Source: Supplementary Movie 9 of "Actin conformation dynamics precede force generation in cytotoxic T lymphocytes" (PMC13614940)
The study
The authors express two fluorescent F-actin probes in primary mouse cytotoxic T lymphocytes (CTLs) and compare where each binds during migration and contact with targets. Both probes derive from the actin-binding domain of utrophin: wild-type (utrnWT) and a mutant with altered F-actin binding (utrnLAM). Differences between them are used as a readout of actin filament conformation.

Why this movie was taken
Other experiments used artificial activating gels; this one uses a real target cell. An OTI CTL expresses eGFP-utrnWT (yellow) and mApple-utrnLAM (magenta). The target is an EL4 mouse lymphoma cell with membrane-targeted Electra2 (cyan), pulsed with the OVA257-264 peptide that the CTL recognises. Cells are on an ICAM-1-coated dish, untreated. Single panel with grey side borders; a single spinning-disc confocal slice, not a projection. The printed clock runs from 0 to 1760 s over 89 frames (about 20 s apart). Scale bar 5 µm.

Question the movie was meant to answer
How are the two actin probes distributed in the CTL, especially where it faces the target cell, and does this change over time?

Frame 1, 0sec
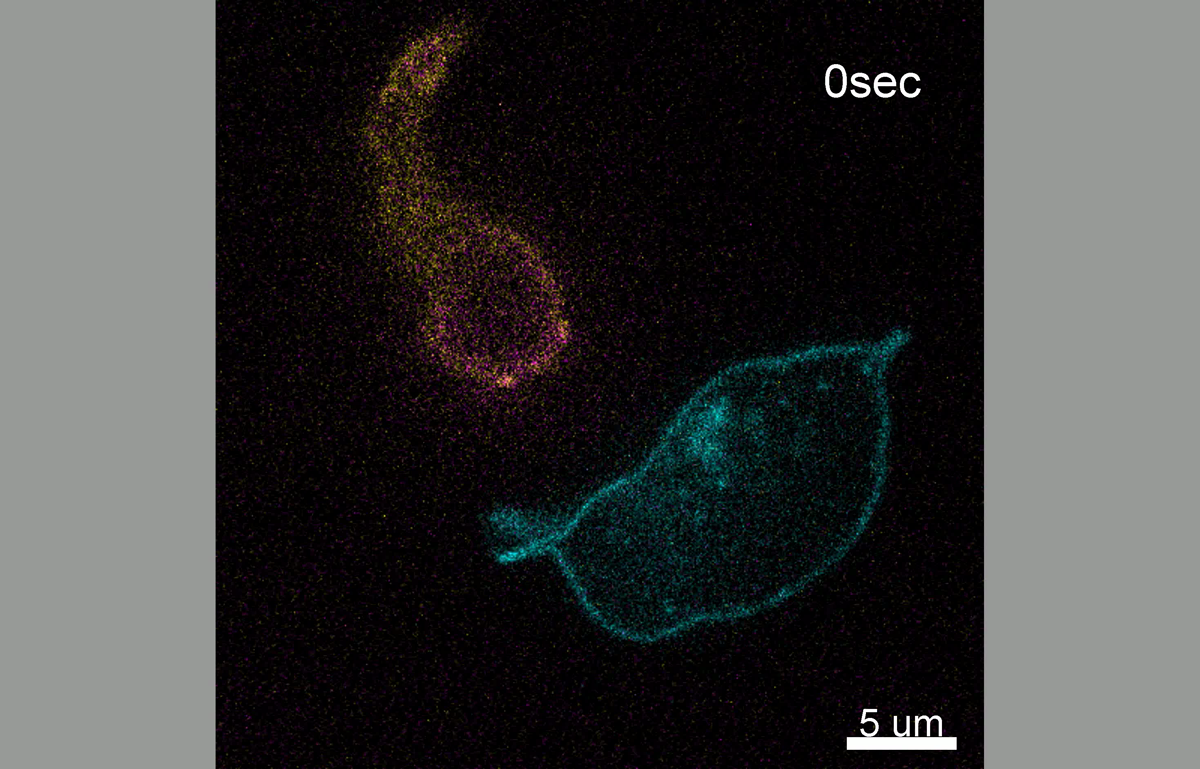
A cytotoxic T lymphocyte (CTL) is near, but not yet touching, the EL4 lymphoma cell it should recognise. The EL4 cell displays OVA257-264 on MHC class I, which the OTI T-cell receptor binds. In CTLs generally, this recognition halts migration, and LFA-1 and actin remodelling build an immune synapse where perforin and granzymes are released. Actin there also transmits force, which may alter filament conformation. Since utrnWT and utrnLAM bind F-actin differently, and utrnLAM favours the leading edge of migrating neutrophils (PMC7688639), the movie asks whether their balance shifts where the CTL faces its target.

For now the CTL is polarised like a migrating cell on ICAM-1, with a rounded body nearer the EL4 cell and a long process trailing away, probably a uropod. In this slice about 6 µm separates the cells, but a projection of the same pair (Supplementary Movie 8) shows a broad, ruffled CTL front partly outside the slice and nearer the target. utrnWT dominates the process, while utrnLAM is relatively richer around the body's cortex, where both overlap in small bright foci on the target-facing side. The projection shows the same bias more clearly, so this asymmetry probably reflects migratory polarity rather than receptor signalling. The body interior is dim because these probes mark mainly cortical F-actin. The EL4 cell has a continuous membrane outline, thin protrusions at both ends and an internal membrane cluster, probably Golgi or endosomes, and shows no sign of damage.

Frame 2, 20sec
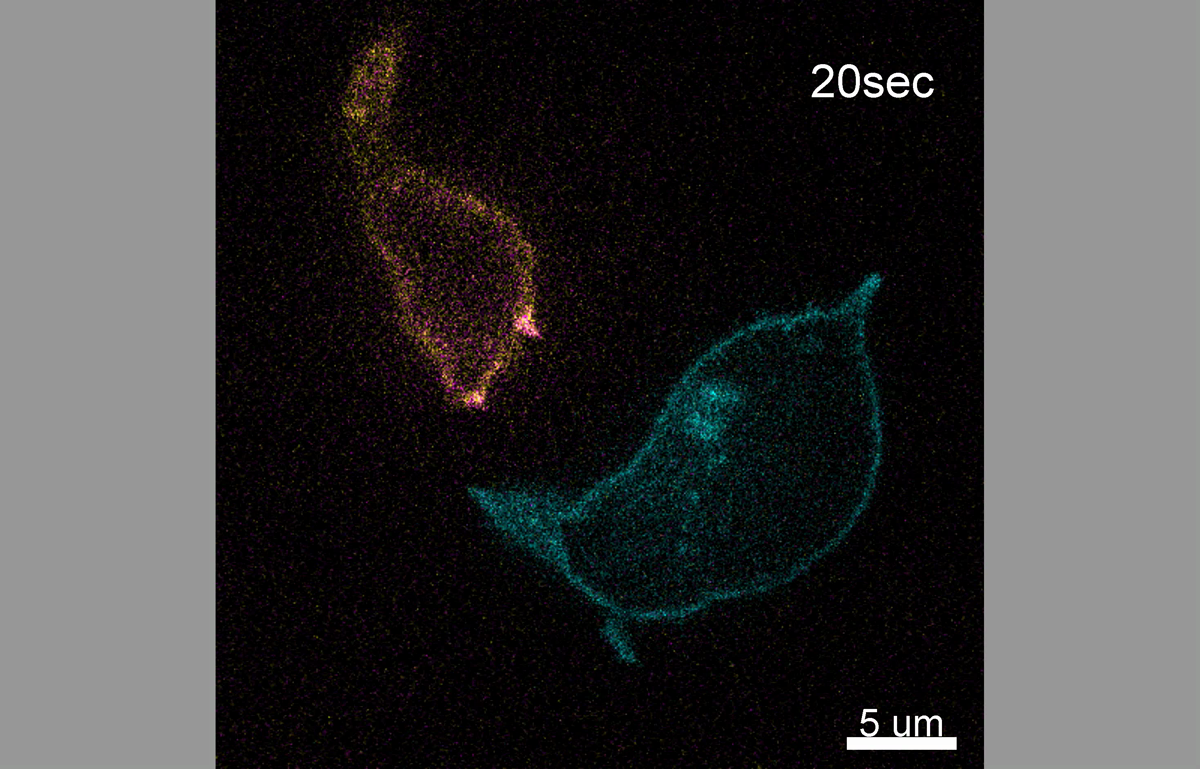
The CTL is assembling actin at discrete points on its target-facing side before any visible contact, but it has not clearly advanced. The two faint foci there have become a pointed tip and a short side spike. Both probes brighten at these sites, consistent with local, probably Arp2/3- or formin-driven, assembly. utrnLAM is relatively richest in the spike, while the tip is more mixed. The flanks now carry substantial utrnWT, so the front–rear bias is weaker than at 0 s; a projection of the same pair shows the same weakening around the whole cell, with two utrnLAM-rich corners left.

Most of the apparent change from a rounded to a wedge-shaped body, and of the shortening of the tail, comes from the slice. In the projection the body is already broad at 0 s, its front stays in nearly the same place, and the tail keeps its length of about 7–8 µm, as expected of a uropod still trailing the cell.

The EL4 cell is motile too: its near-side protrusion has spread into a fan and reaches about 1 µm nearer, and a small process appears underneath. The gap in this slice is about 4 µm, so T-cell receptor engagement still seems unlikely to explain the probe pattern.

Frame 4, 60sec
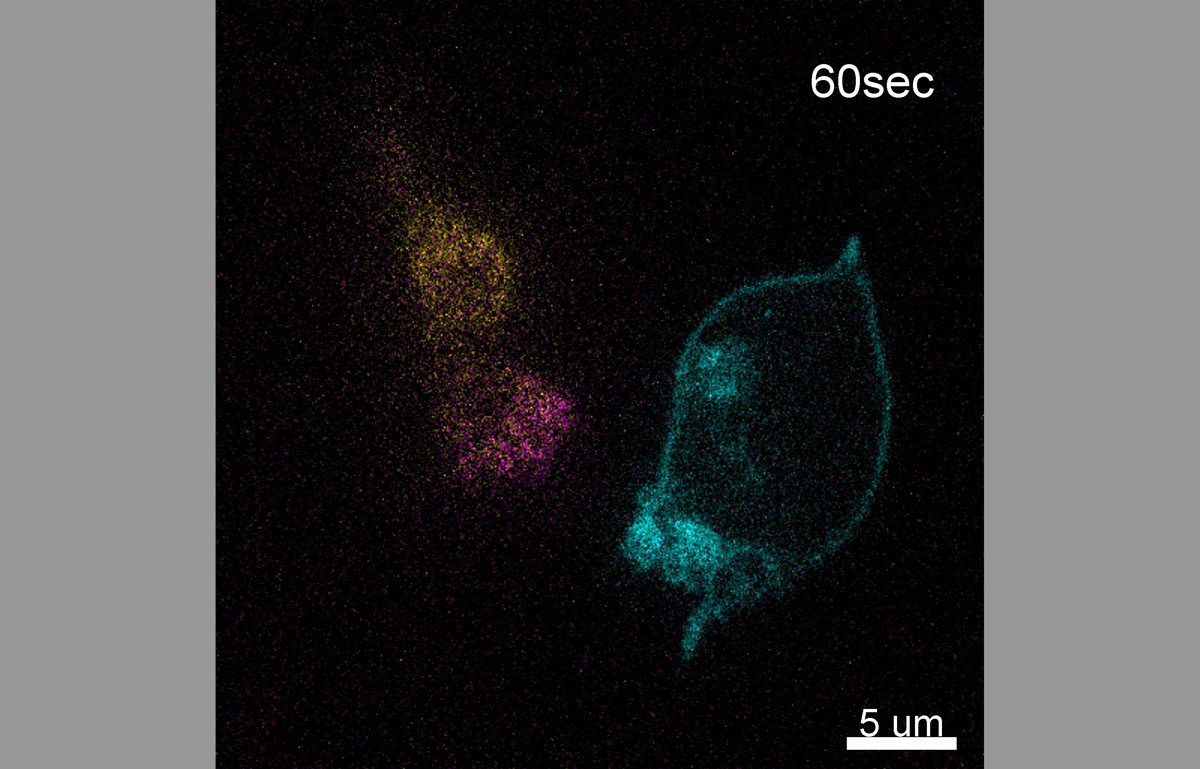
The CTL pushes a broad leading lobe toward the EL4 cell, and its probes are segregated front to rear: utrnLAM dominates the lobe, especially its ragged outer margin, while utrnWT dominates the rounded region behind. The small tip and spike had faded or shortened before this, so they did not simply keep growing. The front's jump of about 4 µm within 20 s is partly the slice reaching a different level, because a projection of the same pair shows about 3 µm, still plausible for a T-cell lamellipodium. The lobe is probably freshly assembled branched actin, whose filament conformation may favour utrnLAM. The slice now grazes the CTL surface, which explains why the cell has lost its cortical outline here. The tail has mostly left the slice rather than faded, and remains long in the projection, supporting a uropod.

The bright membrane at the EL4 cell's near side is a cluster that the projection shows there from the start, so it has come into the slice, while fine protrusions still reach toward the CTL. The cells remain about 3–5 µm apart here and still separated by roughly 2 µm in the projection. utrnLAM enrichment in the lobe again appears before visible contact, favouring migratory polarity over receptor signalling.

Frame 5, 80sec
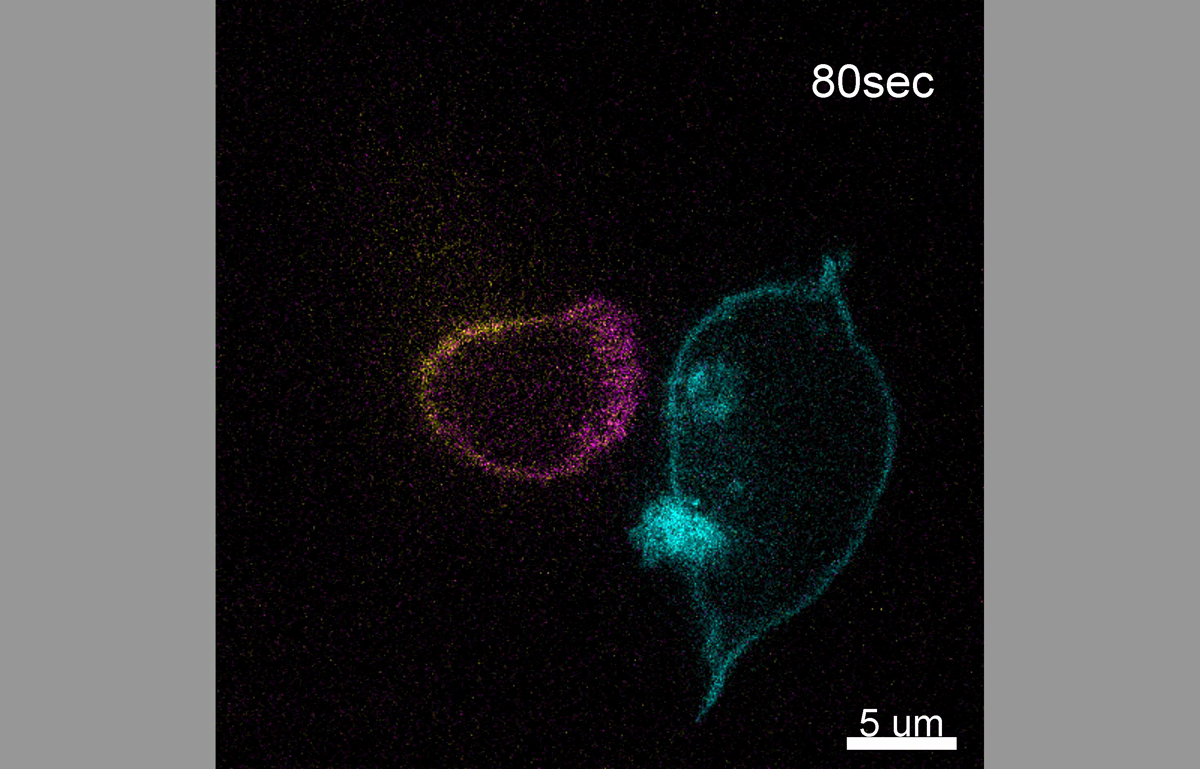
The CTL turns its leading edge onto the EL4 cell and faces it with a broad, actin-rich front. In 20 s this front advanced about 3 µm, narrowing the gap in this slice to roughly 1 µm. Contractile actomyosin at the rear probably drives the body forward, as in other migrating T cells. The tail leaves only a faint, utrnWT-rich haze behind the cell because it now lies outside the slice: a projection of the same pair shows it still attached at the rear, with the body bent between tail and front.

The slice cuts through the cell body and shows a complete cortex, making the polarity more convincing than at 60 s. utrnLAM dominates a thick, target-facing crescent, while utrnWT is relatively richer in the thin rear and adjoining flank; the opposite flank is mixed. The front's thickness fits a dense lamellipodial network, though curved membrane may broaden it.

A dark gap separates the main membranes here, but the two outlines all but meet in the projection, so contacts outside this slice could already engage receptors. The EL4 cell's bright near-side knob is its persistent membrane cluster crossing the slice, with no visible damage.

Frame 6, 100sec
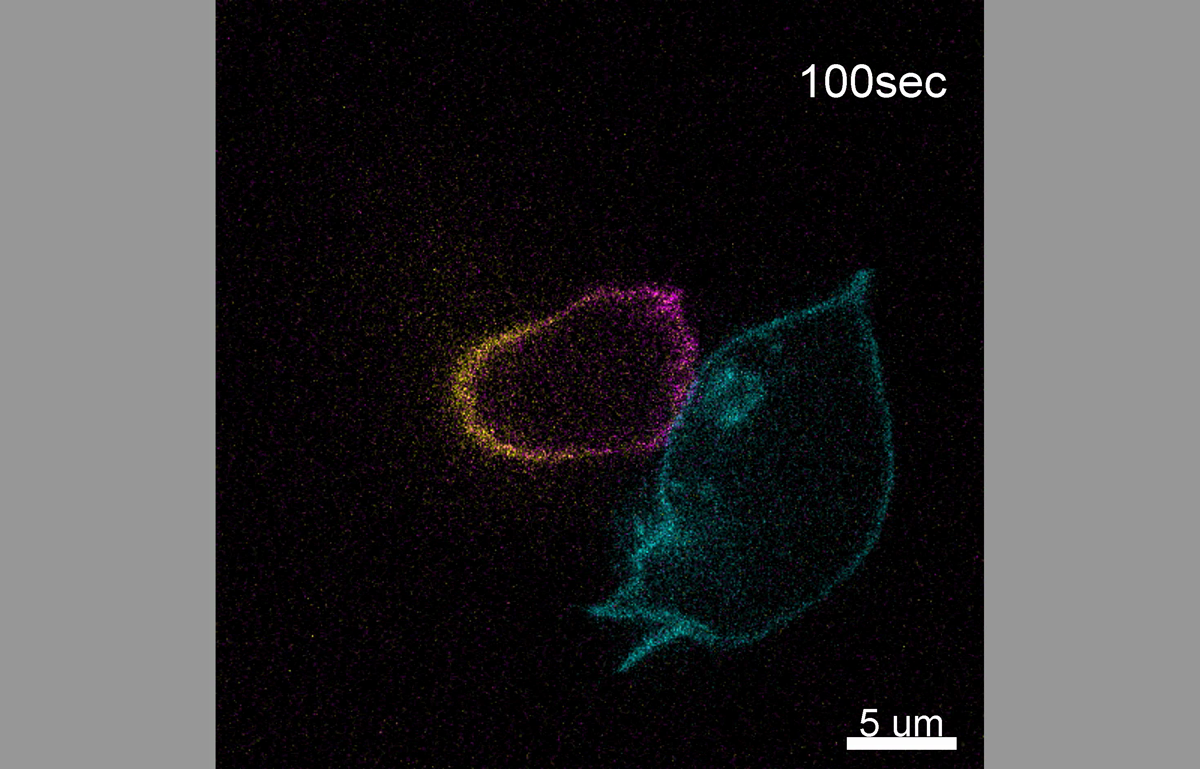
The CTL has made its first visible contact with the EL4 cell, so T-cell receptors can now meet the OVA peptide on MHC class I. The CTL front advanced a further 2–2.5 µm and flattened obliquely along the target, where its actin rim and the EL4 membrane overlap for about 3 µm. LFA-1 binding to ICAM on the EL4 cell probably helps hold this interface, but adhesion and signalling are not reported here.

The probe polarity carries over from migration: utrnLAM dominates the whole front, including an upper corner not touching the target, so contact alone cannot explain it. The thick crescent has thinned, perhaps as the lamellipodium spreads, though slice position may contribute. The CTL's rear also moved forward, less than the front, and its utrnWT-rich cortex is thicker and brighter, fitting a contractile rear.

The EL4 cell's dense knob has left the slice, revealing folds and pointed protrusions away from the contact; a projection of the same pair shows the knob still in place. The target's internal membrane cluster lies behind the interface but was already there, and its outline remains intact.

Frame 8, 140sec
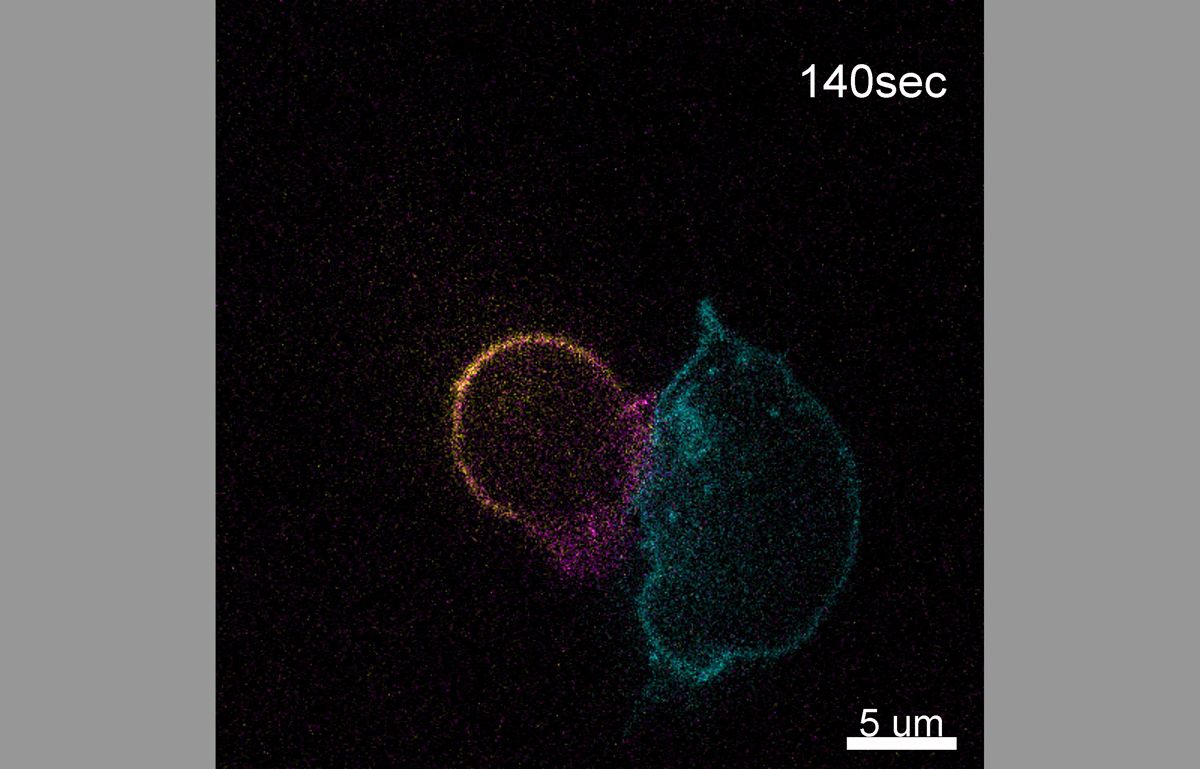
The CTL has stopped advancing and is turning its migratory front into an attachment on the EL4 cell. By 120 s the contact had lengthened from about 3 to 6 µm, and it has since held roughly that length while the cell rounded up behind it. Its rear has gained no net ground, and the interface shifted rearward as the EL4 cell moved toward the CTL. In other CTLs, receptor signalling and calcium arrest migration this way, but physical blocking by the target could also contribute.

utrnLAM still dominates the interface, but actin assembly is not confined there: the free upper corner has gone, and a utrnLAM-rich lobe has grown at the lower edge, apparently beside the target. The lobe probably reflects continued scanning or spreading; its blur suggests a grazing slice. The rear cortex in this slice is thinner and more mixed, though still relatively utrnWT-rich. A projection of the same pair shows the uropod still attached outside the slice and beginning to shorten.

The EL4 cell has rounded in this slice, with most of its lower folds now out of plane, and its outline remains continuous, so there is no visible sign of killing.

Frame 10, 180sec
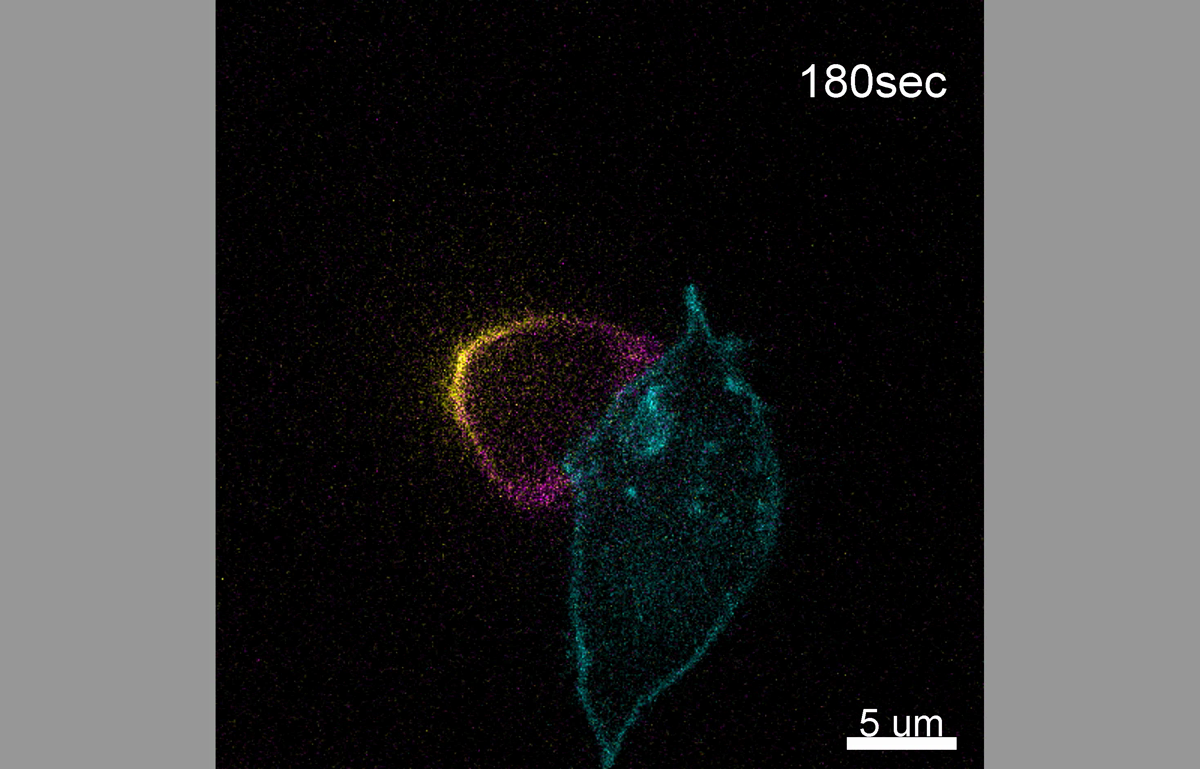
The CTL is spreading into a broader, synapse-like contact. The interface has lengthened from about 5–6 to 7 µm and straightened obliquely along the EL4 cell, while the CTL's far side has stayed almost in place, so the CTL has flattened against its target.

By 180 s, actin has thinned across the middle of the contact, leaving utrnLAM mainly in two dense patches at its edges; at 160 s it still lined much of the upper interface. A slice through a peripheral actin ring would look like this. In other CTLs, such rings form within a minute or so of contact (PMC4448150), and central actin clearing accompanies granule delivery, but granules are not labelled and the clearing may not last.

utrnWT has concentrated into a bright cap opposite the contact, close to where a projection of the same pair shows the shortening uropod attached outside this slice. The cap probably marks contractile rear cortex. The probes are now more sharply segregated.

The EL4 cell moved several micrometres toward the CTL and stretched into a tapered tail, so its own motility helps reshape the interface. Its membrane remains continuous.

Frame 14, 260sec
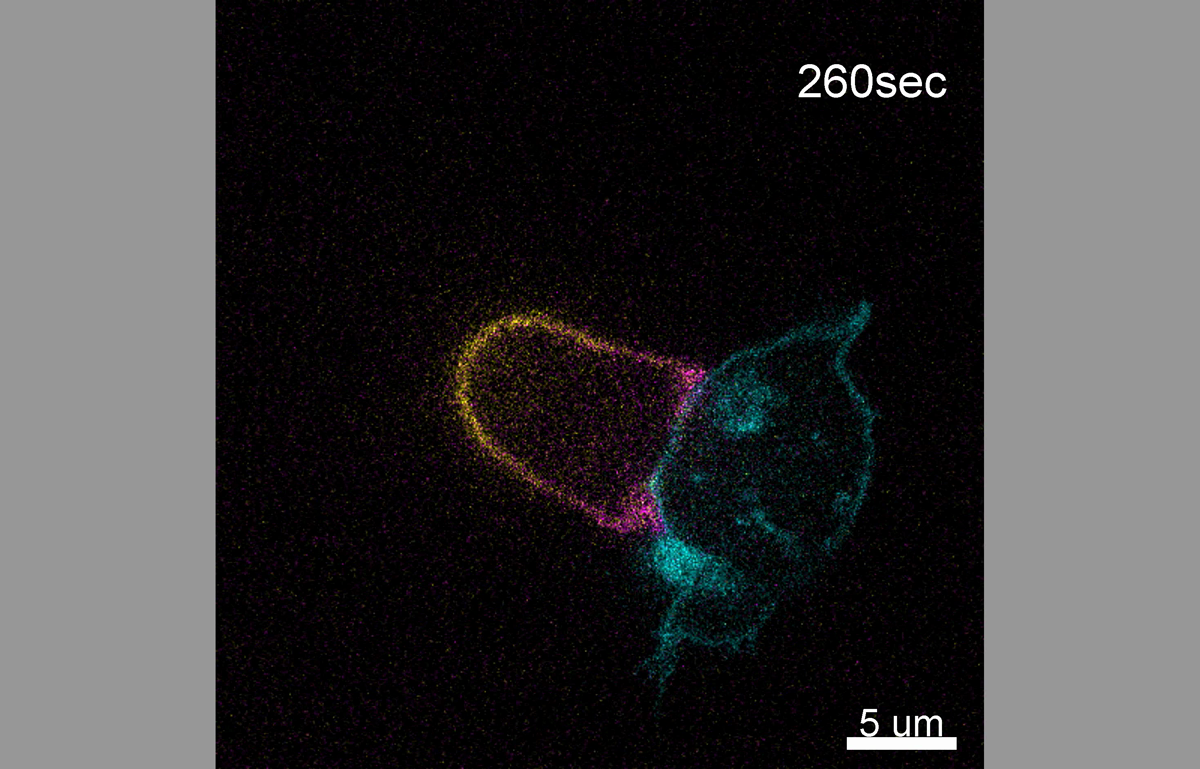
The CTL is holding a stable, ring-like synapse while being stretched, probably by its moving target. The interface stays about 6–7 µm long, but its midpoint moves roughly 3 µm with the EL4 cell, while the CTL's rear barely shifts. The CTL therefore lengthens from about 7.5 to 10.5 µm, mostly after 220 s, and its flanks straighten as if under tension. Active CTL pushing cannot be excluded. Outside this slice, a projection of the same pair shows the uropod shrinking to a small bump by 260 s, about 160 s after contact; in other CTLs it rounds into the body within 3–5 min (PMC4448150).

utrnLAM remains concentrated at both contact edges, with a sparser centre and a thin strip returning along the upper interface by 240 s. This persistence strengthens the peripheral-ring reading and suggests that the ring helps anchor the cells under load. utrnWT still marks the rear, but its bright cap has dimmed and mixed signal extends along the flanks, so the segregation is more graded than at 180 s; cortical redistribution or bleaching could explain this.

The EL4 cell has retracted its tail and rounded into the CTL. Its dense membrane cluster comes back into the slice beside the contact; the patchy lower outline is probably a graze through folds, so this is not evidence of killing.

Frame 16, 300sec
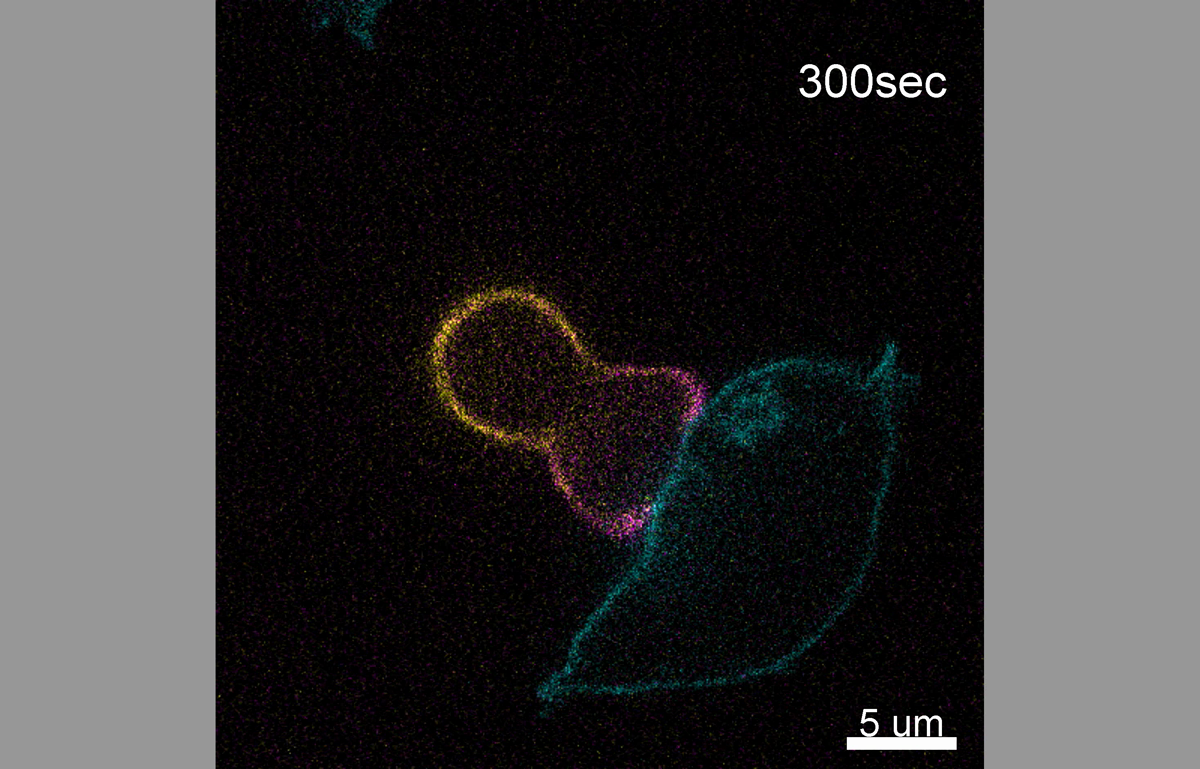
The CTL is constricting around its middle, dividing itself into a target-bound front lobe and a rounded rear. The waist begins as a shallow indentation at 280 s and narrows from about 7 to 4 µm by 300 s. Cortical actomyosin probably drives this, but myosin is unlabelled and neither probe marks an obvious contractile band. The contact midpoint barely moves while the rear shifts about 1 µm away, so pulling by the target, favoured at 260 s, explains this lengthening less well than internal squeezing.

The waist roughly marks the probe boundary: utrnWT dominates the rear cortex, utrnLAM the front lobe and contact edges, so segregation is sharp again. The contact shortens to roughly 6 µm but keeps its sparse centre, so the ring-like synapse survives the shape change.

The EL4 cell has opened its folds into a broad, tapered body with a smoother outline. This fits spreading, though slice position or swelling could contribute; its membrane remains continuous, with no clear sign of killing.

